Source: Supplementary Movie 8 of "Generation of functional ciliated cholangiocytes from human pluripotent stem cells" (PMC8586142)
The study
The authors differentiate human pluripotent stem cells into cholangiocytes, the epithelial cells lining bile ducts, and test their functions, including whether they sense moving fluid, a role attributed to the primary cilium on their apical surface.

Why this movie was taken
It belongs to the flow experiments and shows the non-ciliated condition; the text describes these as cholangiocytes treated with EGF, which inhibits primary cilia formation. The cells come from a human embryonic stem cell line carrying the calcium sensor GCaMP3 (green, brighter when cytosolic calcium rises). In these experiments cells are plated on fibronectin in a flow chamber in Tyrode buffer, and a peristaltic pump moves fluid over them. Single panel, confocal microscope; cilia are not labelled. The printed clock runs from 0:00 to 9:58, probably minutes:seconds, over 107 frames (about 5.6 s apart if so). Scale bar 100 µm. The flow rate and the moment flow starts are not stated for this movie.

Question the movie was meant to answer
Does calcium in these non-ciliated cells change or not when fluid flows over them, and if it does, when and where?

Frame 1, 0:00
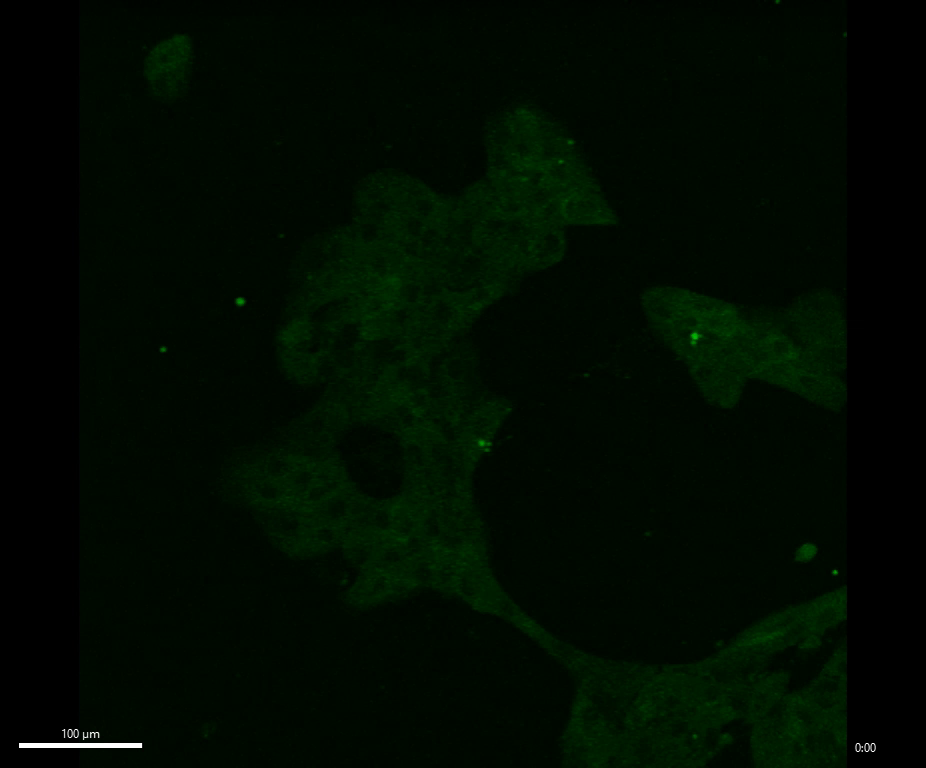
These cholangiocytes, derived from human embryonic stem cells, are at or near resting calcium. GCaMP3 is dim and fairly even through the large epithelial island, the neighbouring patches and the few isolated cells, with no cell or group of cells standing out as if in a transient. The darker ovals within the sheet are probably nuclei, since GCaMP3 is largely kept out of them, so the signal mostly reports cytosolic calcium. The few intense specks are too small to be whole cells and are probably debris or granules.

In bile ducts, cholangiocytes line the lumen and modify bile. Each normally carries an apical primary cilium; from other work, flow is thought to bend it and let calcium in through the polycystin-1/polycystin-2 complex, with release from internal stores amplifying the rise. EGF treatment was used here to prevent these cilia forming, though their absence cannot be checked in this movie. The test is whether flow still raises calcium. It could do so without cilia, through stretch-activated channels such as Piezo1, or through released ATP acting on P2Y receptors.

The cells form a partial sheet with gaps and a narrow cellular bridge, so many have free edges as well as neighbours that might relay a signal. Whether flow has begun is unknown; this frame serves as a provisional baseline.

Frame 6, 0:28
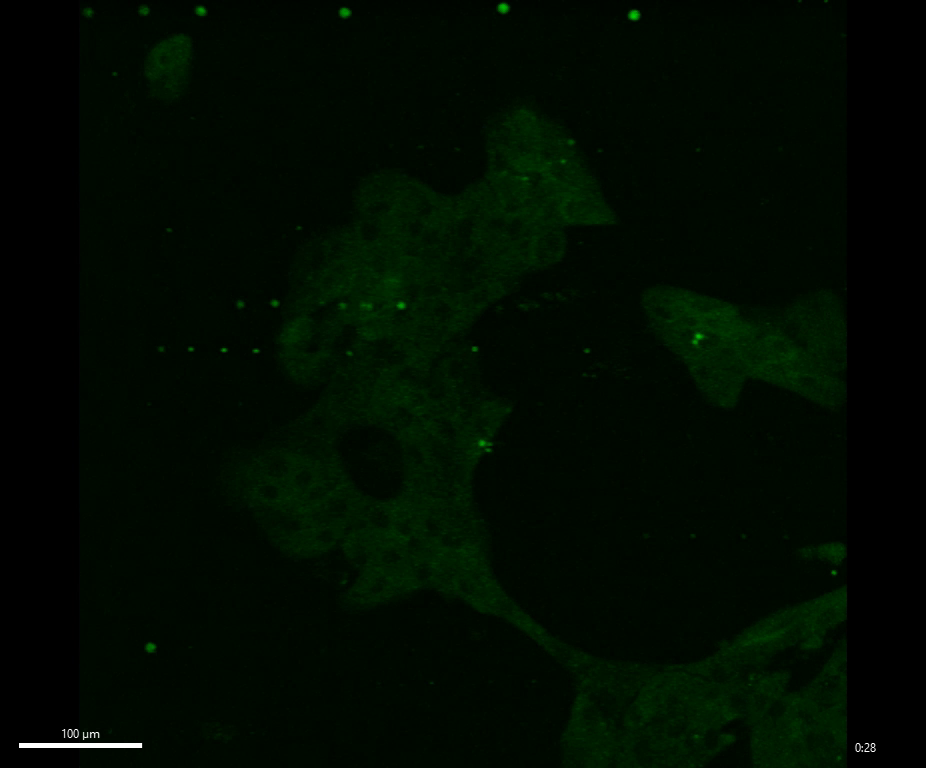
Fluid has now begun to move over the cholangiocytes, but their calcium has not yet responded. Loose particles that stayed in place through 0:22 are swept across the main island toward the separate patch at 0:28, and a small rounded cell or fragment in the gap smears the same way, so it was barely attached. Each row of dots is probably one particle caught repeatedly while a single image was built up, so the dots crossing the island are not calcium flashes within cells. Their widening spacing suggests that the particles are accelerating as the pump starts.

The spread cells hold their outlines, so their adhesions to fibronectin withstand the drag. GCaMP3 does not rise anywhere. It dips by about 6% over most of the island, bridge and patches together, which is more likely a small focus shift as the pump starts than a fall in calcium. The frames before 0:28 can now serve as a baseline with little or no flow. Shear has acted for only seconds at most, so a response through channels, released ATP or stores could still follow.

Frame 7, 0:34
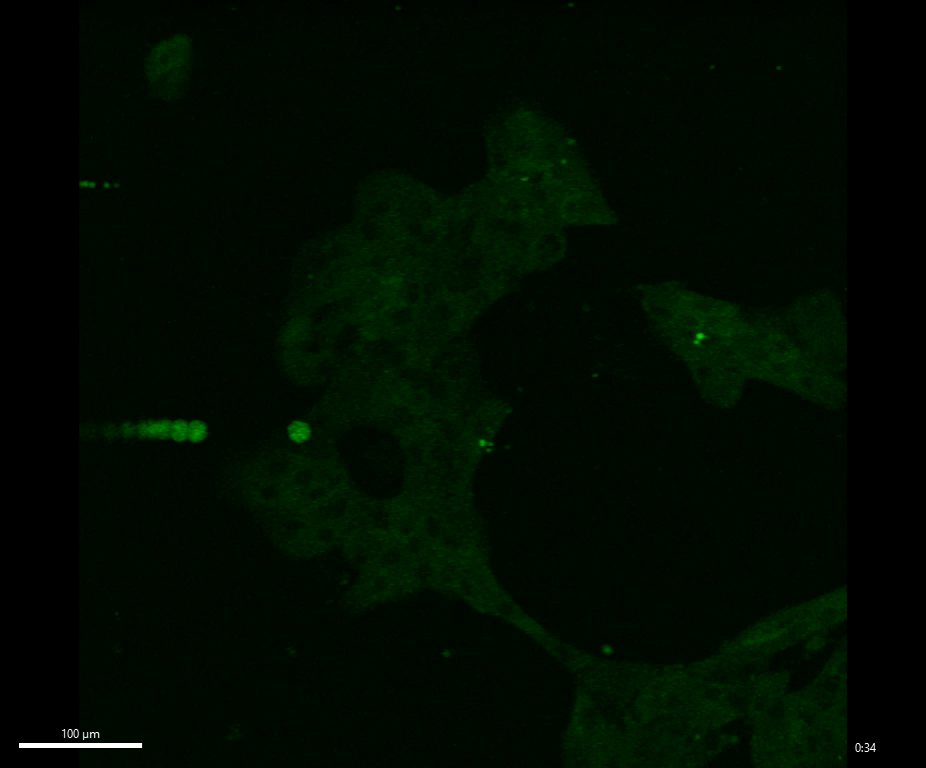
The attached cholangiocytes stay at resting calcium through about the first 6 to 12 s of flow. GCaMP3 shows no rise in the main island, its upstream edge, the bridge or the separate patches, so neither a fast channel-driven influx nor a wave between neighbours is visible yet. A slower response, for example to accumulating ATP, remains possible.

The bright body reaching the island is about 18 µm across, the size of a rounded cell, so it is probably a detached cholangiocyte carried in by the fluid. Its brightness may reflect its rounded thickness or calcium raised by damage, and says nothing about flow sensing in the sheet. The small body loosened in the gap at 0:28 is gone, probably washed away.

The drifting cell's images overlap, then jump apart, so the steady acceleration I suggested earlier looks doubtful: flow is probably uneven, perhaps pulsing with the peristaltic pump, though height above the cells also affects speed.

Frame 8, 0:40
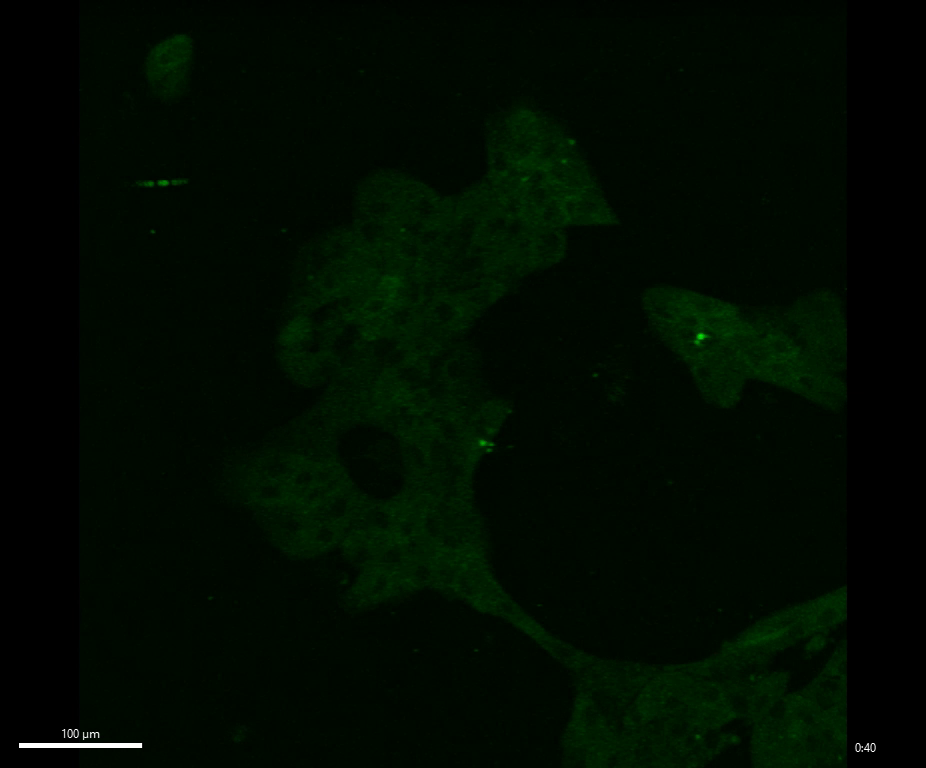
The attached cholangiocytes still show no calcium response after roughly 12 to 18 s of flow. GCaMP3 in the main island is slightly brighter than at 0:34, but this only returns it to its pre-flow level after a small shared dip at flow onset. The recovery has no origin or front, so it is probably a focus shift settling as flow loads the chamber rather than a calcium rise.

The drifting rounded cell has gone without settling on the island, and the cells near its path show no local transient, so its passage did not visibly trigger mechanical or ATP-driven signalling there. Flow continues, since new fragments streak past upstream of the island.

The sheet and bridge stay attached. The upstream tip of the separate patch also holds its position: the material that seemed to extend it at 0:34 was passing over it. Bright granules on or in that patch have slipped about 4 µm downstream since 0:22, so drag probably moves loosely held material there while the patch's edge stays anchored.

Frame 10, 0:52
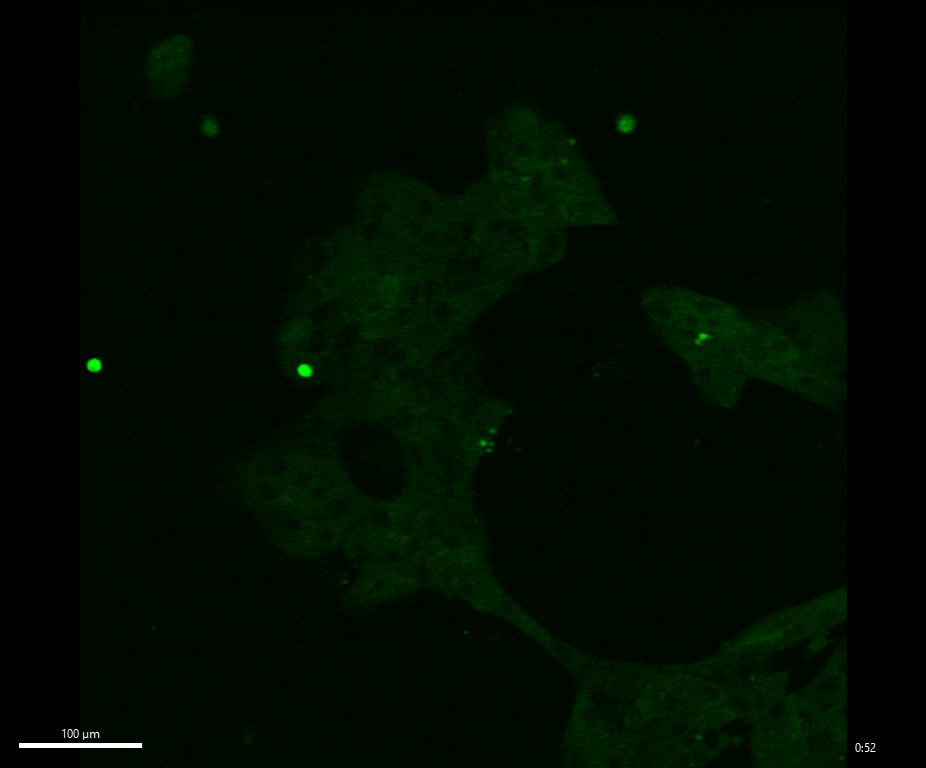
The attached cholangiocytes remain at resting calcium after roughly 24 to 30 s of flow. GCaMP3 in the main island has stayed within about 3% of its pre-flow level at 0:46 and 0:52, so no shared rise has built up. No cell flashes and no wave spreads from the upstream edge, bridge or patches. This argues against a fast response through stretch-activated channels, at least one large enough for GCaMP3 to report; slower ATP signalling remains possible.

Detached rounded cells, about 12 µm across, now pass in the fluid. Four are seen, but they line up in two matched pairs, so they may be two cells each caught twice. The bright one over the island's upstream margin is compact and round, unlike the spread cells beneath, so it is probably not a transient in the sheet. Their wide separation, if they are repeats, suggests faster flow than before, or cells travelling higher above the sheet.

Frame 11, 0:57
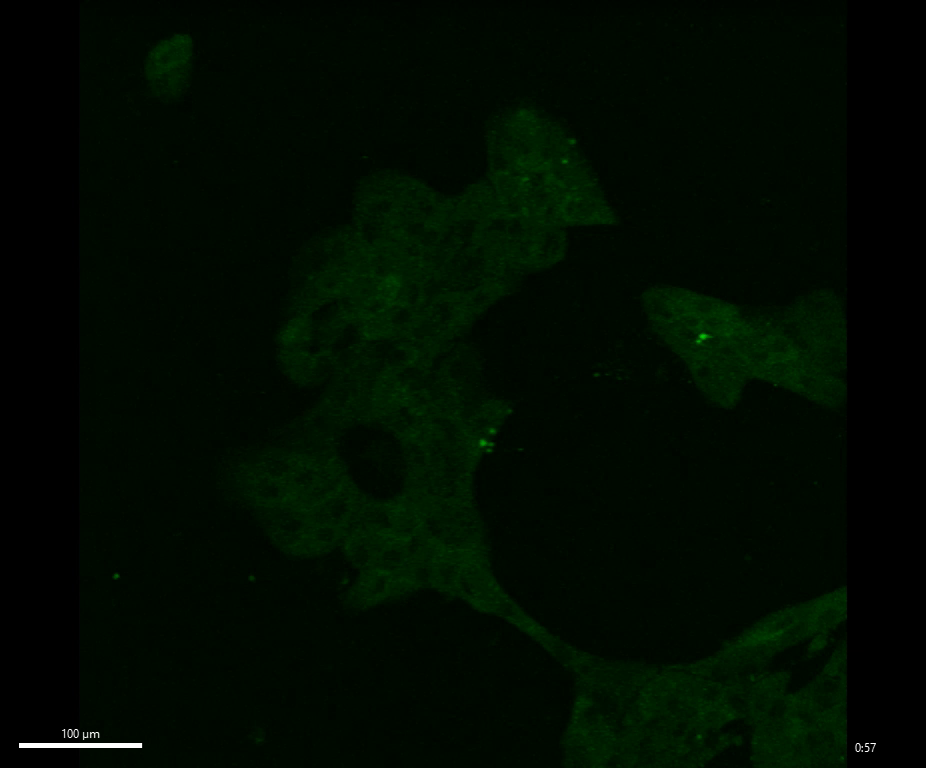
The attached cholangiocytes are still at resting calcium after roughly 30 to 35 s of flow. GCaMP3 stays low in the main island, bridge, separate patches and lone cell, with no flashing cell and no spreading front. The upstream lobe of the island looks slightly brighter and its rim crisper, but nuclei and edges sharpen with it, so a small focus shift explains this at least as well as a calcium rise.

The rounded cells seen at 0:52 have all gone. The bright one over the upstream margin left only dim, spread cells beneath it, which supports its being a passing detached cell rather than a transient in the sheet. Those cells show no clear local response to its passage, so it triggered no visible mechanical or ATP-driven signal.

Flow probably continues: new small fragments appear upstream, and fine debris trails downstream from the island's inner edge. The sheet remains firmly adherent, so its silence does not reflect detachment.

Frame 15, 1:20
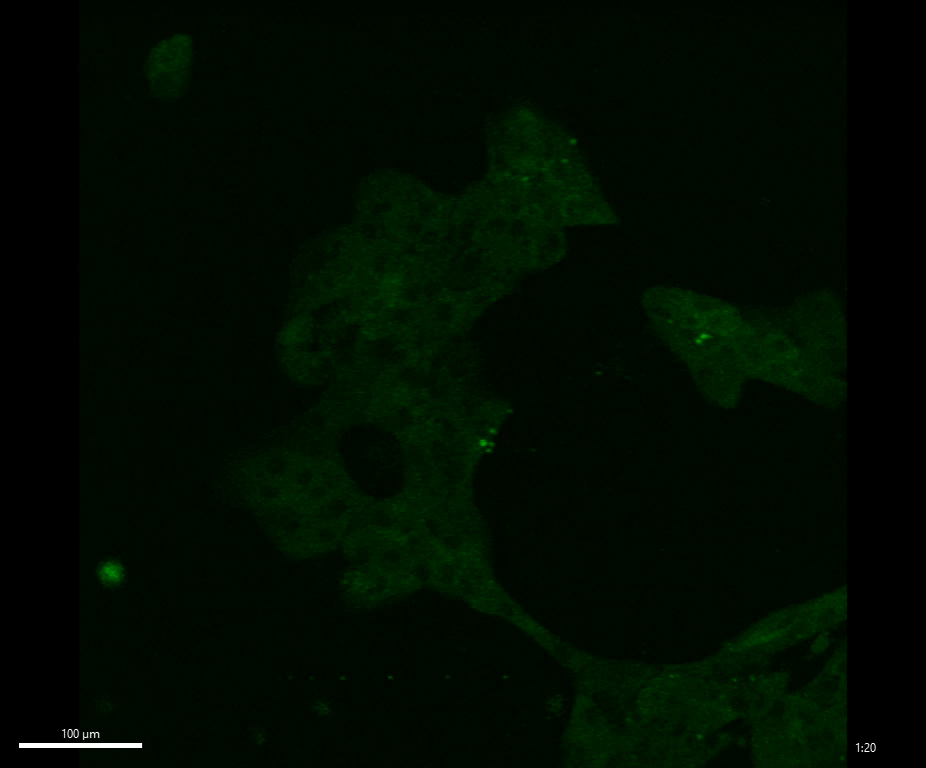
The attached cholangiocytes are still at resting calcium after roughly 52 to 58 s of flow. GCaMP3 shows no sustained or spreading rise in the main island, bridge, separate patches or lone cell. A response that needs tens of seconds, such as signalling by accumulating ATP, is therefore becoming less likely, though not excluded.

One spot needs checking. The tip of the island's lower lobe, unchanged through 1:15, has a brighter, mottled patch at 1:20. This could be a local transient in one or two edge cells. More probably it is a detached cell passing overhead: a bright rounded cell about 20 µm across has just appeared upstream at nearly the same level, and the patch lies about 200 µm further along. Three dimmer bodies nearby are spaced about as far apart, as expected if moving cells are caught repeatedly. If the patch is calcium, it should persist or spread in the next frames.

These cells and a row of particle images show that fluid is still moving, while the sheet stays attached.

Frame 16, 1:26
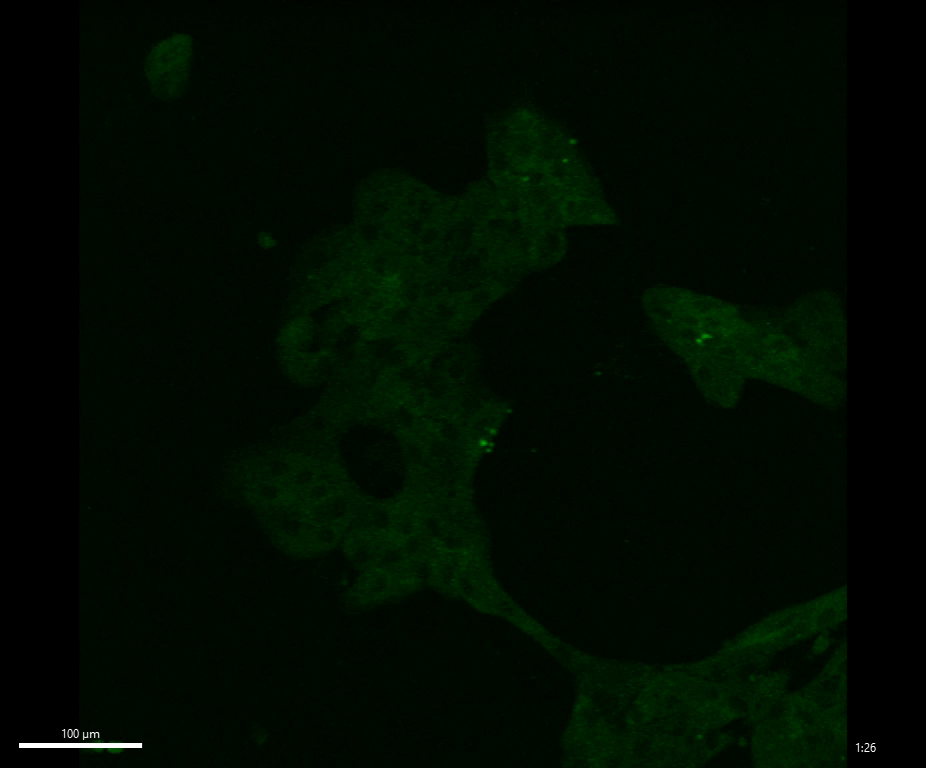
The attached cholangiocytes remain at resting calcium after roughly 58 to 64 s of flow, and the one candidate response has gone. At the tip of the island's lower lobe, the bright mottled patch from 1:20 has vanished, leaving dim GCaMP3 like that of neighbouring cells. A brief transient could also fade within 6 s, but the patch seemed to reach slightly past the edge now visible, and the bright rounded cell upstream left in the same interval. The patch was therefore probably a detached cell passing overhead. No neighbouring cell brightens, so no calcium wave spread from there.

Detached bodies are still arriving: a small, dim one lies just off the island's upper upstream margin, and a brighter pair has appeared far upstream of the lower lobe. One faint body near that lobe has kept its place since 1:20, so it has probably caught on the substrate. Nuclei look a little crisper in the lower lobe, which fits a slight focus shift rather than a calcium change.

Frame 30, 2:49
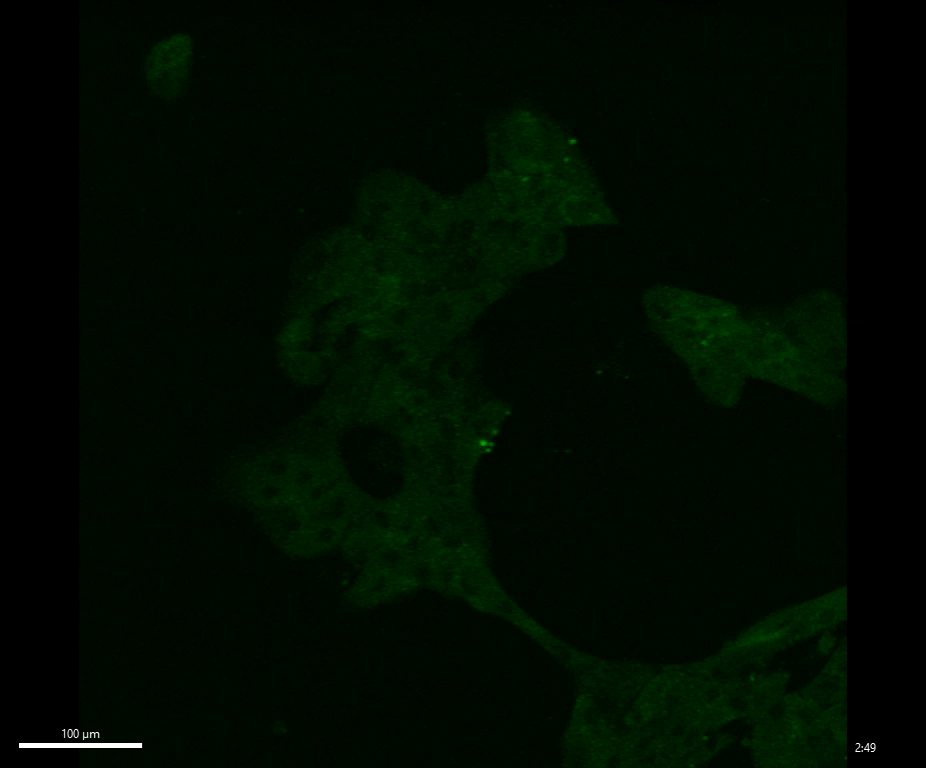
The attached cholangiocytes stay at resting calcium through about 2 min 20 s of flow. GCaMP3 shows no transient or wave in the island, bridge, patches or lone cell, so a delayed response to accumulating ATP now looks unlikely, at least one large enough for GCaMP3 to report. Nuclei and texture are a little sharper by 2:49, which fits refocusing.

The detached pair seen far upstream at 1:26 is probably the group that drifts along the lower margin at roughly 10 µm/s and reaches the lower patch near 2:07. The bright spots there are gone by 2:19, leaving cells at their earlier level, so this contact or near-contact evoked no visible signal.

No large bodies pass at the sampled times after that, but a speck in the gap creeps steadily downstream, nearly 30 µm in all, so shear probably still acts near the surface. The faint body I described as caught near the lower lobe has also slipped downstream, so it is only loosely held. The sheet itself stays attached.

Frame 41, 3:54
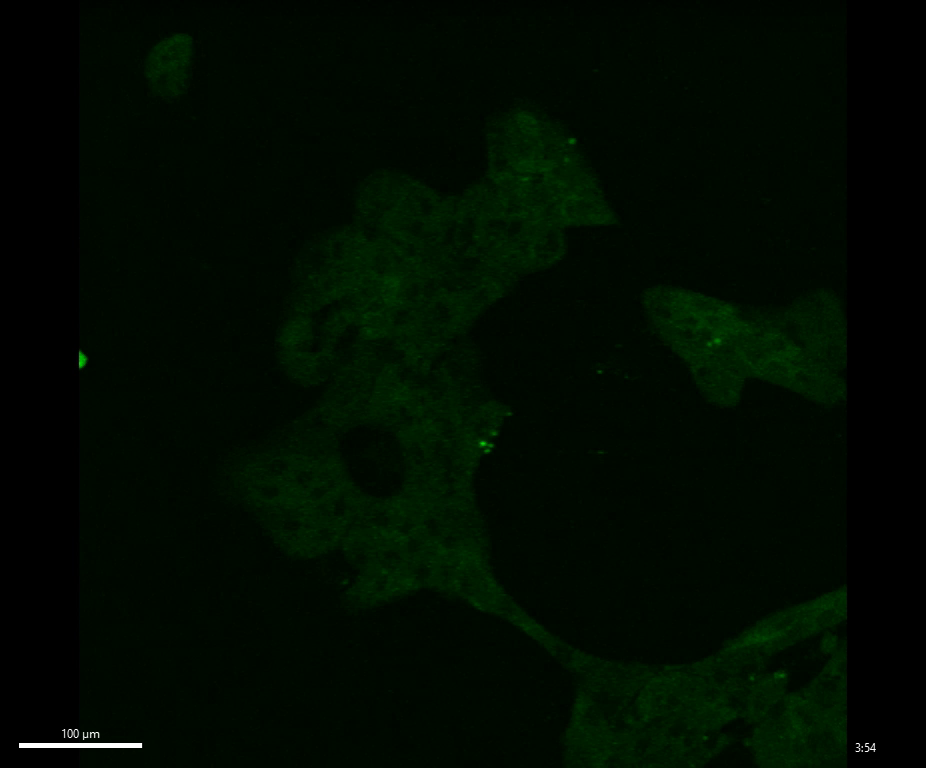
The attached cholangiocytes remain at resting calcium after nearly 3.5 min of flow. GCaMP3 shows no flashing cell and no spreading front in the island, bridge or patches. The lone cell and the island's upstream rim look slightly dimmer, which probably reflects focus or mild bleaching. The silence fits the loss of ciliary flow sensing under EGF, but without a ciliated control or a calcium stimulus here, this movie alone cannot show that missing cilia are the cause.

The flow continues: a row of particle images lies upstream at 3:01, and the speck in the gap creeps about another 25 µm downstream. At 3:42 a detached cell or fragment appears beside the root of the bridge; it is gone by 3:54, and the bridge cells show no response. Another bright body is entering from upstream. Small bright specks on the separate and lower patches have appeared or shifted, but are granule-sized, so they are probably debris or granules rather than cellular transients.

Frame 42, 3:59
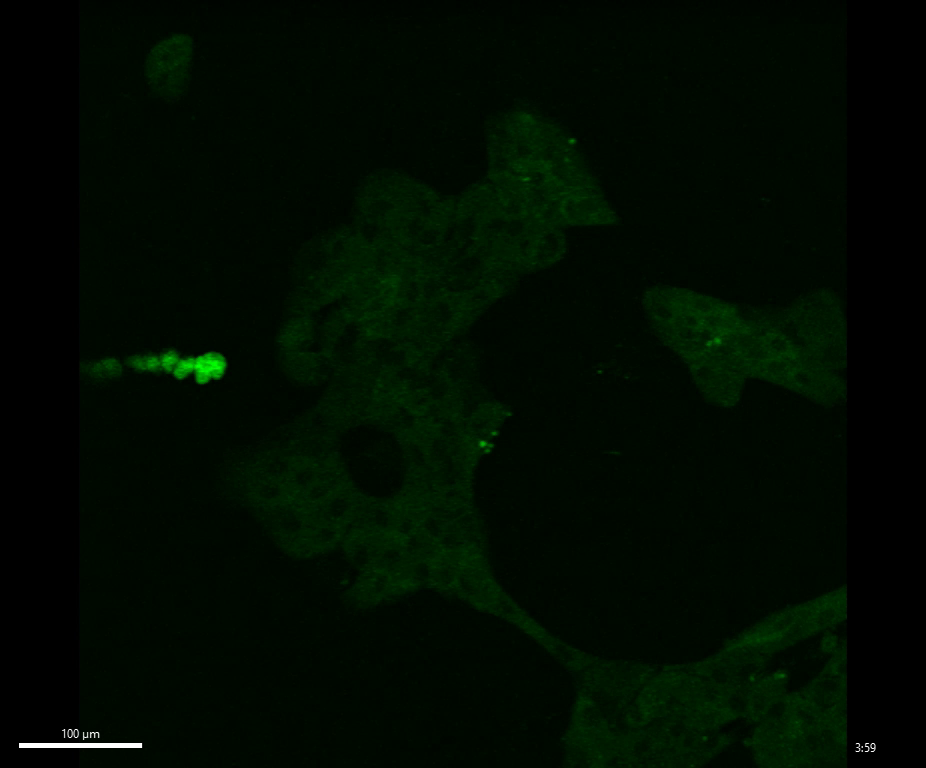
The attached cholangiocytes remain at resting calcium while a much larger detached body drifts toward them. GCaMP3 shows no rise or wave in the island, bridge, patches or lone cell. Nuclei are slightly crisper in places, which fits a small focus shift rather than a calcium change.

The bright body entering at 3:54 is probably the front of a lumpy string of rounded cells, now about 120 µm long, whose leading end has advanced roughly 110 µm (about 20 µm/s) and lies some 45 µm from the island's upstream rim. It could be a strip of cells that peeled off together, still joined by cell-cell junctions, with its dim tail out of focus. It could equally be one small clump imaged repeatedly, brightest where it slowed. A true chain should keep its length and order. Its brightness may reflect rounded thickness or damage-raised calcium. Since it has not touched the sheet, this interval does not test contact; the rim cells are the ones to watch.

